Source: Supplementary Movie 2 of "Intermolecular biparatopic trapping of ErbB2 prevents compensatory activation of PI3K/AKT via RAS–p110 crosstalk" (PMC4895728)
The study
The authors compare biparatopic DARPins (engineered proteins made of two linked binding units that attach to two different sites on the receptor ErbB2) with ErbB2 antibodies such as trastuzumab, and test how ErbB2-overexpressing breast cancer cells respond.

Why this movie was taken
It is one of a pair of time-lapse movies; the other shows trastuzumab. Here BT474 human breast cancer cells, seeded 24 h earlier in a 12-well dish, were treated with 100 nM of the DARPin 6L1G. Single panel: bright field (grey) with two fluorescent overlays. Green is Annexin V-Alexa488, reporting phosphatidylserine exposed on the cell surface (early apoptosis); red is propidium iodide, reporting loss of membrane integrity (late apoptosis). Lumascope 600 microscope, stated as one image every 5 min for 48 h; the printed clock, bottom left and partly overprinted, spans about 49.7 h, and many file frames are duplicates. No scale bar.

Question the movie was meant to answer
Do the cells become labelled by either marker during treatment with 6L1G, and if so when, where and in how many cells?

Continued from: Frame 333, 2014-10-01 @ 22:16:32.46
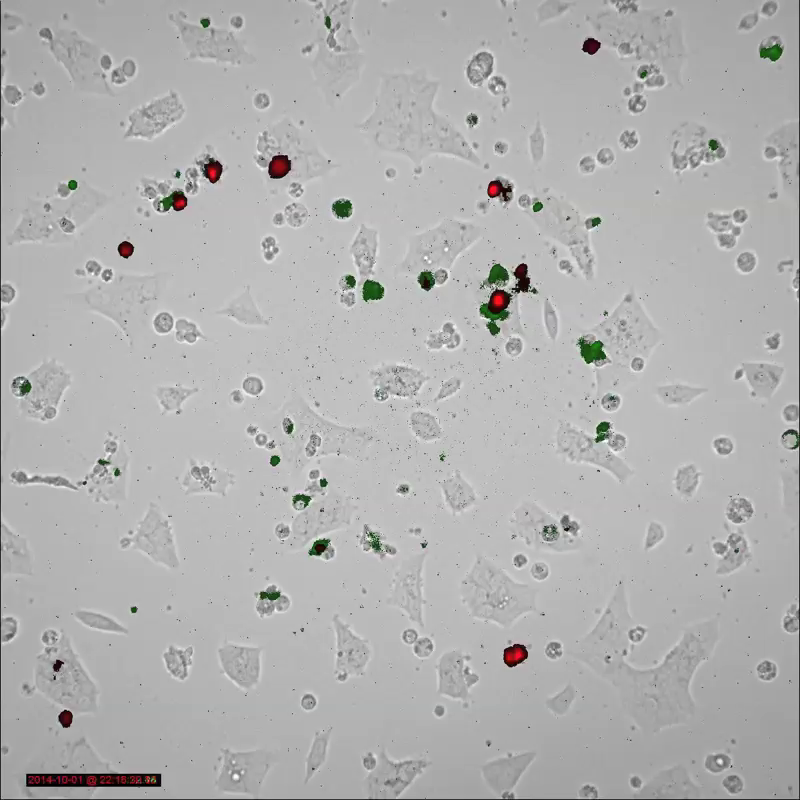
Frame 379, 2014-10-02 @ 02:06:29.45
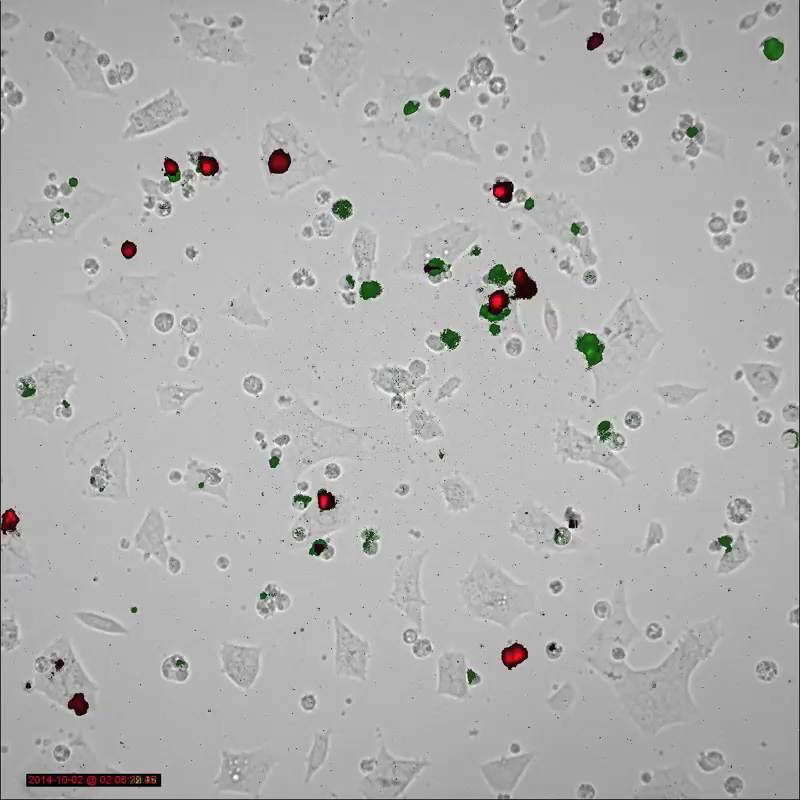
BT474 cells keep entering apoptosis at island edges, and one cluster shows how briefly exposed phosphatidylserine can be detected. Left of centre, an already blebbed cluster gains Annexin V within about 40 minutes and is covered by 75, then fragments and is bare within roughly three hours without taking up propidium iodide. Shedding of marked fragments is probable, so counts at any one moment miss some deaths.

Below the first central pair, one of the two bodies left by the recent division binds Annexin V about 35 minutes in, nearly four hours after the split, while its sister stays round and unlabelled. Daughters of one cell thus do not die together.

On the island below centre, a pale, rounded cell turns propidium iodide-positive across its whole area within five minutes, about two hours in, and brightens in place over the next half hour, with only a speck of Annexin V beside it. The leaking cluster on the central island also fills further with dye. The large upper-central island sheds Annexin V-marked bodies while its remainder stays spread. At left, a contracted strand-like cell gives way to a faint flat outline, probably respreading; the propidium iodide-positive body appearing nearby shifts to the field edge and is more likely loose.

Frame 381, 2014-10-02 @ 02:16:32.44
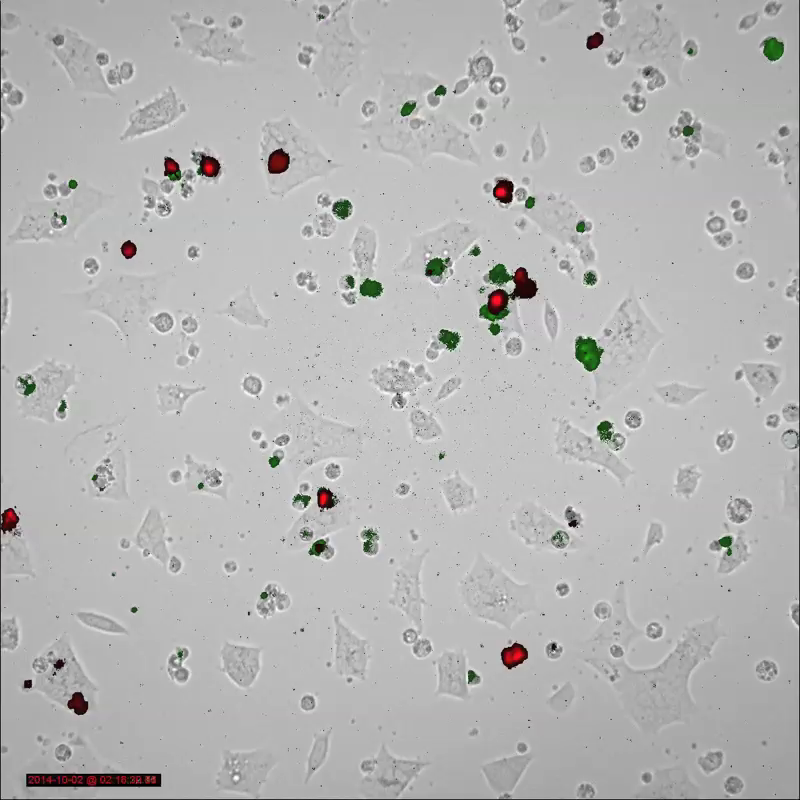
A BT474 cell divides in these ten minutes, more than 31 hours into treatment, while others nearby are dying. Near the centre, a smooth round cell perched on the edge of a spread, textured neighbour is replaced within five minutes by two smaller rounded bodies of similar size. It had stayed round for over an hour beforehand. This is how mitosis looks in these islands, and neither body carries Annexin V or propidium iodide, so it is a better reading than apoptotic blebbing. The textured neighbour keeps its spread outline.

At lower left, an already lobed cell with a small Annexin V patch rearranges its lobes into a short chain and still excludes propidium iodide. A small round body on the curved island that first blebbed gains modestly more Annexin V, probably as phosphatidylserine exposure spreads.

No cell clearly begins leaking. The dim propidium iodide core in the left-hand cell of the first central pair shrinks to a small spot, but this signal is too near the display threshold to indicate membrane repair. Most islands keep their spread, unlabelled shape.

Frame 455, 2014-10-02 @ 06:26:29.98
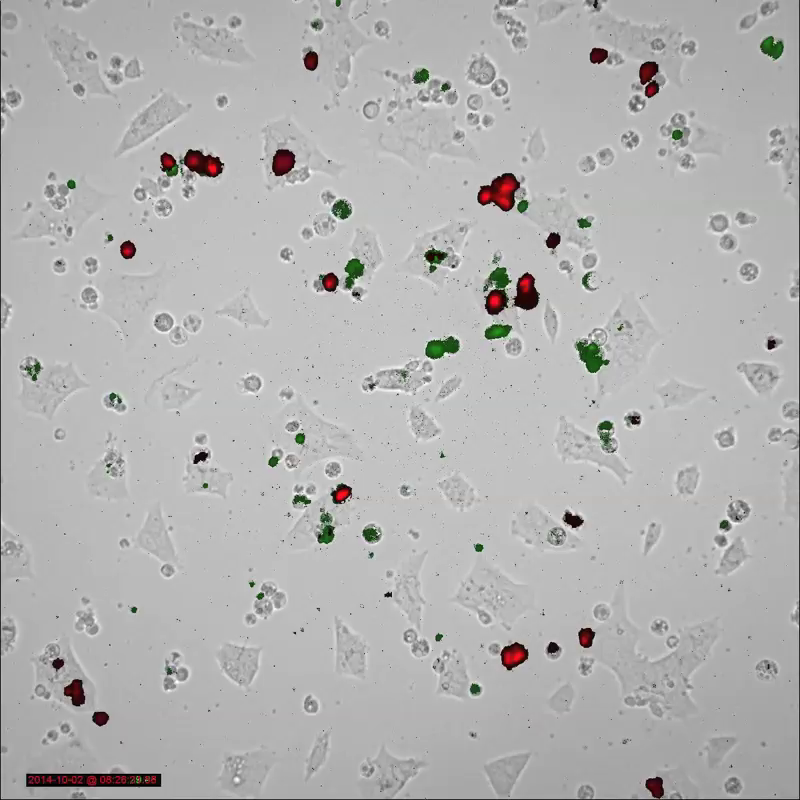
Membrane failure is now spreading, often abruptly and in cells with little Annexin V. Beside the upper loose dead body, the bleb cluster left by the island that first blebbed fills with propidium iodide within about 10 minutes early on, having leaked faintly for hours. Later, about five hours in, two textured bodies at the top-right island fill one after the other within 10 minutes, as do a compact body beside the large lower-right island and one near the top, all in place. A lobe of the chain left of the central pair also fills. Phosphatidylserine exposure was probably missed, shed or below the display threshold, or these cells lysed directly. Bodies at the field edges may simply have drifted in.

The two bodies from the central division flatten within about an hour. The textured cell and its neighbours then stay spread for some four hours before lobes appear and the cell contracts, still almost unlabelled.

Early apoptosis continues. Below the central pair, Annexin V spreads to the second body of the marked doublet. At lower left, a smooth spindle cell rounds up, stays round for about two hours and breaks into lobes at the end, probably a failed mitosis. Many islands remain spread. The frame's own clock reads 08:26, so this interval lasted about six hours.

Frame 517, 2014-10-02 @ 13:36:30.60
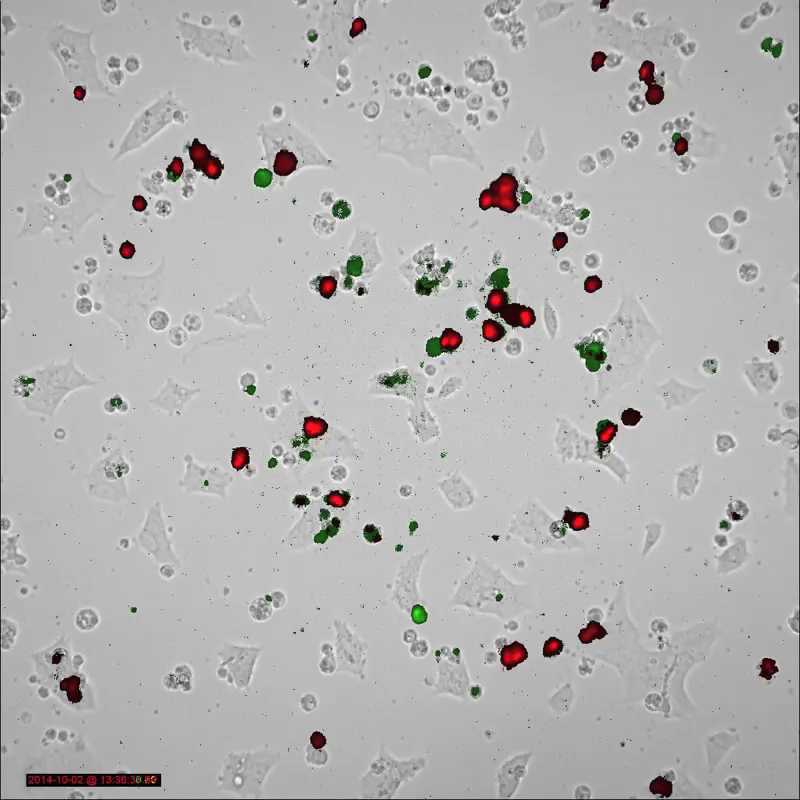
Late apoptosis is now progressing in cells already marked by Annexin V. Below the central pair, one marked body fills with propidium iodide within about 15 minutes early in the interval. In a neighbouring marked doublet, one half leaks only in the last hour or so, about 14 hours after it first bound Annexin V, and its partner still excludes the dye. Marked bodies at upper right, right of centre and on an island at right also become positive. In each the dye appears within five to ten minutes after many hours of exclusion. Failure therefore occurs body by body and suddenly, probably when each exhausts its ATP and membrane repair. Other bodies fill just as fast with no Annexin V of their own, including one left of centre beside a marked body.

Apoptosis is still starting elsewhere. The textured central cell that had contracted gains patchy Annexin V within about 25 minutes, although flat cytoplasm persists beneath. A body beside the first island's dead cell becomes marked within the first hour, and another at an elongated cell's lower tip some hours later. The central island marked by Annexin V contracts, respreads, then breaks into lobes.

A positive body leaves a left-hand island intact, so it was loose. Many islands remain spread and unlabelled.

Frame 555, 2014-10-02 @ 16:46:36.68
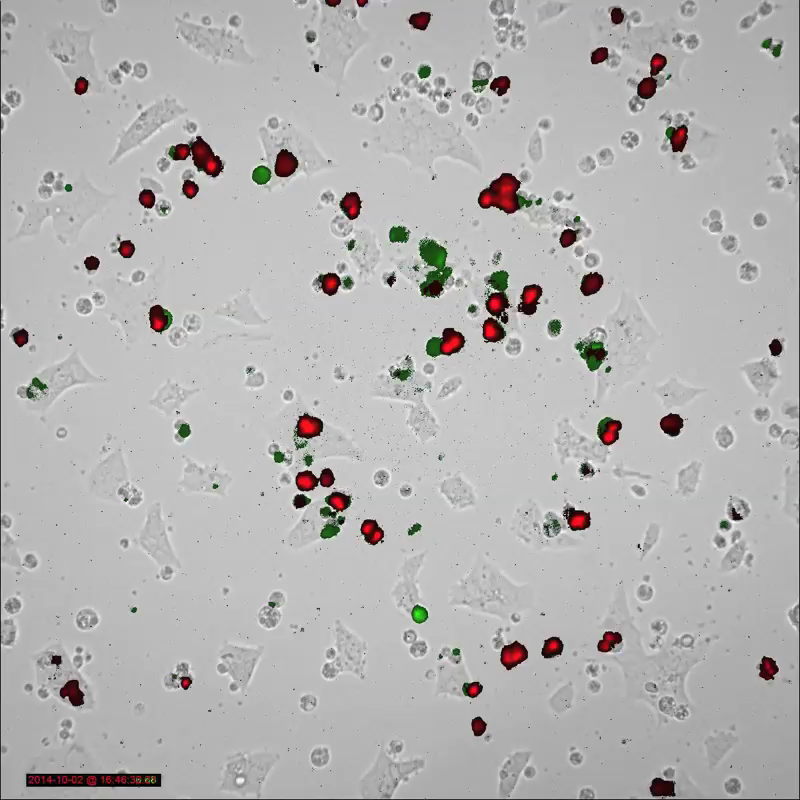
Single BT474 cells still enter apoptosis some 46 hours in, while membrane failure overtakes many of those marked earlier. A smooth spindle cell right of centre rounds up over about an hour, then binds Annexin V over the next 40 minutes or so, so a cell can stay attached for almost two days before committing. The central island that had broken into lobes gains Annexin V across a large upper lobe within about 20 minutes, probably by rapid scramblase activation.

Annexin V-marked bodies below centre, beside a small lower island and at upper centre then admit propidium iodide. At left, a round, unlabelled cell that had not changed for over an hour fills with propidium iodide within a single five-minute step, and Annexin V appears along one side in the same image. Both probably entered through one rupture, since a torn membrane also lets Annexin V reach phosphatidylserine on the inner leaflet. That cell need not have passed through an early apoptotic stage. The partner half of the doublet below the central pair still excludes the dye.

Other positive bodies glide to new sites and are loose. A cell leaves the right-hand island unlabelled, and many islands remain spread.

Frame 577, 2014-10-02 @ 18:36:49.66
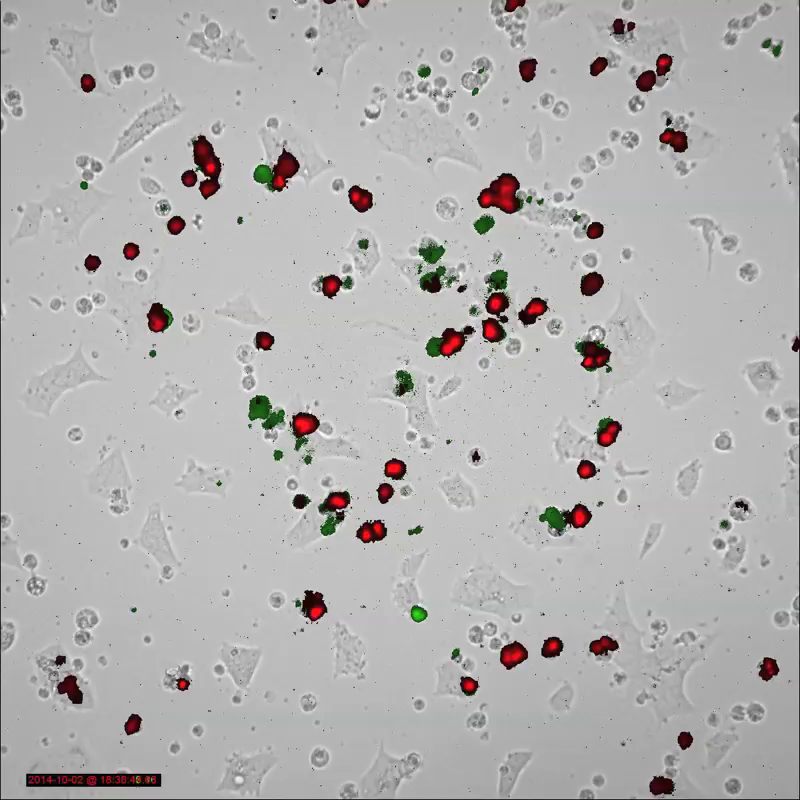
At 48 h, deaths on the remaining BT474 islands still come one cell at a time. The left-hand island sheds its Annexin V-marked cluster, which glides across bare substrate to rest beside a dead cell below centre, leaving the island spread and unlabelled. That death was probably confined to one cell or to overlying remains, although cells still attached may yet be committed.

New deaths continue. On the textured island at lower right, a rounded, sparsely marked body is covered by Annexin V within about 25 minutes. Membrane failure follows elsewhere: the long-marked cluster beside the island right of centre gains bright propidium iodide cores, and a rounded cell below it fills within a single five-minute step in the last half hour or so, with little Annexin V seen. At lower left of centre, one of a pair of round bodies joined by a speck of Annexin V fills within about 25 minutes while its partner stays unlabelled; it then shifts, so it is weakly attached.

The doublet's partner half still excludes propidium iodide. Several other positive bodies merely drift, so local counts partly reflect transport.

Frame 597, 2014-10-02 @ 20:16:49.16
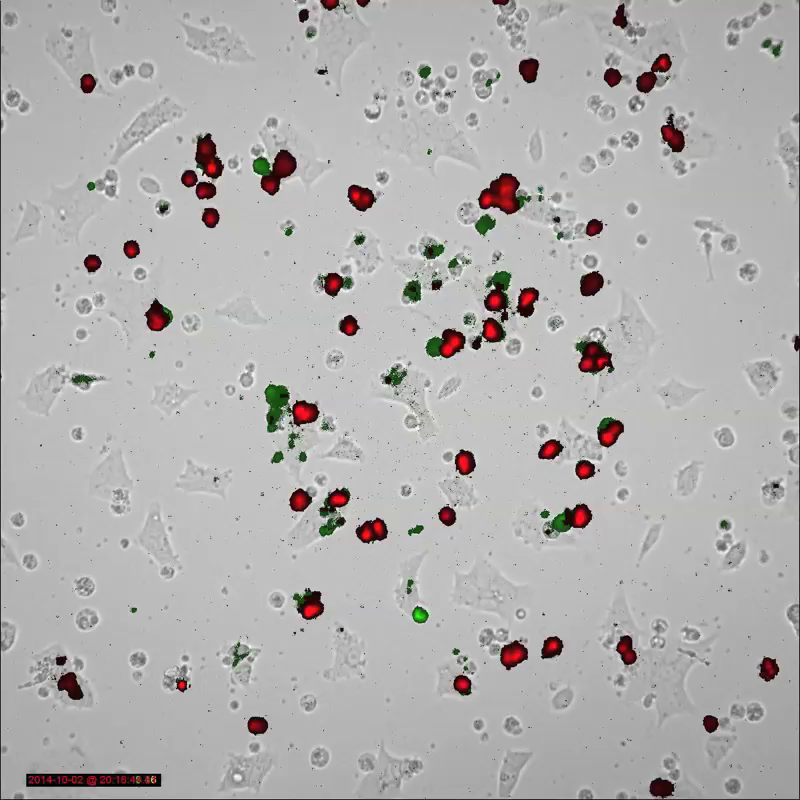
At nearly 50 h, even well-spread BT474 cells are still committing to apoptosis. A triangular, unlabelled cell at lower left of centre contracts into lobes within the first 15 minutes of this interval, yet gains patchy Annexin V only in the last ten, so blebbing precedes detectable phosphatidylserine by about 80 minutes. On an angular island at left, the right-hand cell pulls back its pointed tip and becomes a blebbing ball within half an hour, and it too binds Annexin V only in the last ten minutes. Both had been spread for two days, so a spread shape does not guarantee survival.

Membrane failure can also follow detachment: a round body with a faint propidium iodide core glides from near centre toward a right-hand island and fills abruptly on arrival, within five minutes. A dim body below centre fills within about 15 minutes. The doublet's partner half still excludes the dye.

The movie thus shows staggered, often blebbing-first apoptosis with variable and often sudden leakage, while many cells remain spread and unlabelled. Attributing it to 6L1G needs a comparison with untreated cells.

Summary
BT474 cells depend on ErbB2 signalling through PI3K-Akt and MAPK. From other work, DARPins of this type bridge domains 1 and 4 of neighbouring ErbB2 molecules and trap them in an inactive form, and 6L1G lowers phosphorylation in the PI3K-Akt and ERK pathways with PARP cleavage by 24 h [PMC8213836]. This movie shows only the cells' fate. Nearly all cells start attached and unlabelled. By about 2.7 h a few islands erupt into blebs, and by 3.5 h the first clear cells expose phosphatidylserine. Blebbing often comes first, by tens of minutes to several hours.

Deaths then recruit single cells and island edges, without synchrony, until the end, while other cells in the same islands still divide, at least until about 32 h. Propidium iodide-positive bodies number three at 4.5 h, about seven at 23 h, about 20 at 38 h, 32 at 43 h and 50 at 50 h. Many gain the dye in place and others drift in. Where both steps could be followed in one body, leakage came about 5 hours to most of a day after Annexin V, yet the dye itself often appeared within 5 to 15 minutes. Annexin V-marked patches level off at roughly 30 from about 28 h, because label is lost as it is gained. By the end, rounded bodies and debris crowd the surviving islands, several of them shrunken, yet a substantial minority of cells remains spread and unlabelled.

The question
Yes: cells become labelled by both markers. Annexin V marks a few cells from 2.7 to 3.5 h, mainly on blebbed cells at island edges and tips. Propidium iodide uptake in place is first clear at about 14 h on a small upper-left island, occurs in several cells by 23 h and is widespread from about 38 h.

The movie answers when and where well, but how many only partly. Annexin V is transient, some bodies drift, and many rounded bodies never show label, more of them toward the dimmer field margins, so detection may be uneven. The companion trastuzumab movie, imaged for about 48 h, stays almost unlabelled: a handful of positive bodies present from early on does not multiply, and only one clear Annexin V-marked cluster appears, after about 40 h. Imaging and dyes alone are therefore unlikely to explain the deaths under 6L1G, which probably follow from the treatment. It is one field per condition, recorded on different days, and untreated cells are still missing.

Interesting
First, much of the lobing that reversed was cell division. Cells rounded for half an hour or more, split within five to ten minutes, sometimes with blebs, and their daughters flattened unlabelled. Other rounded cells, and one daughter, broke into lobes and bound Annexin V. I am confident of several divisions and moderately sure of deaths around mitosis. Loss of survival signalling may tip cells stressed by mitosis into death. A histone reporter with a caspase-3 reporter, beside untreated cells, would test it.

Second, some cells lost Annexin V without taking up propidium iodide, including the first island-tip cell. Others filled with propidium iodide within five minutes with no Annexin V before. The first could mean shedding of fragments or bleaching; the second suggests sudden lysis, perhaps a separate lytic death route. I am fairly sure of the pattern. Less frequent illumination, a caspase inhibitor and markers of gasdermin or MLKL activity would test it.

Third, neighbours in one island differed in fate by almost two days, and the two halves of one divided cell differed too: one leaked and the other still excluded the dye at the end. Variation in ErbB2 level, cell-cycle stage or Akt/FOXO activity could explain this, which is a guess. Single-cell Akt and cell-cycle reporters, tracked to death, would test it.

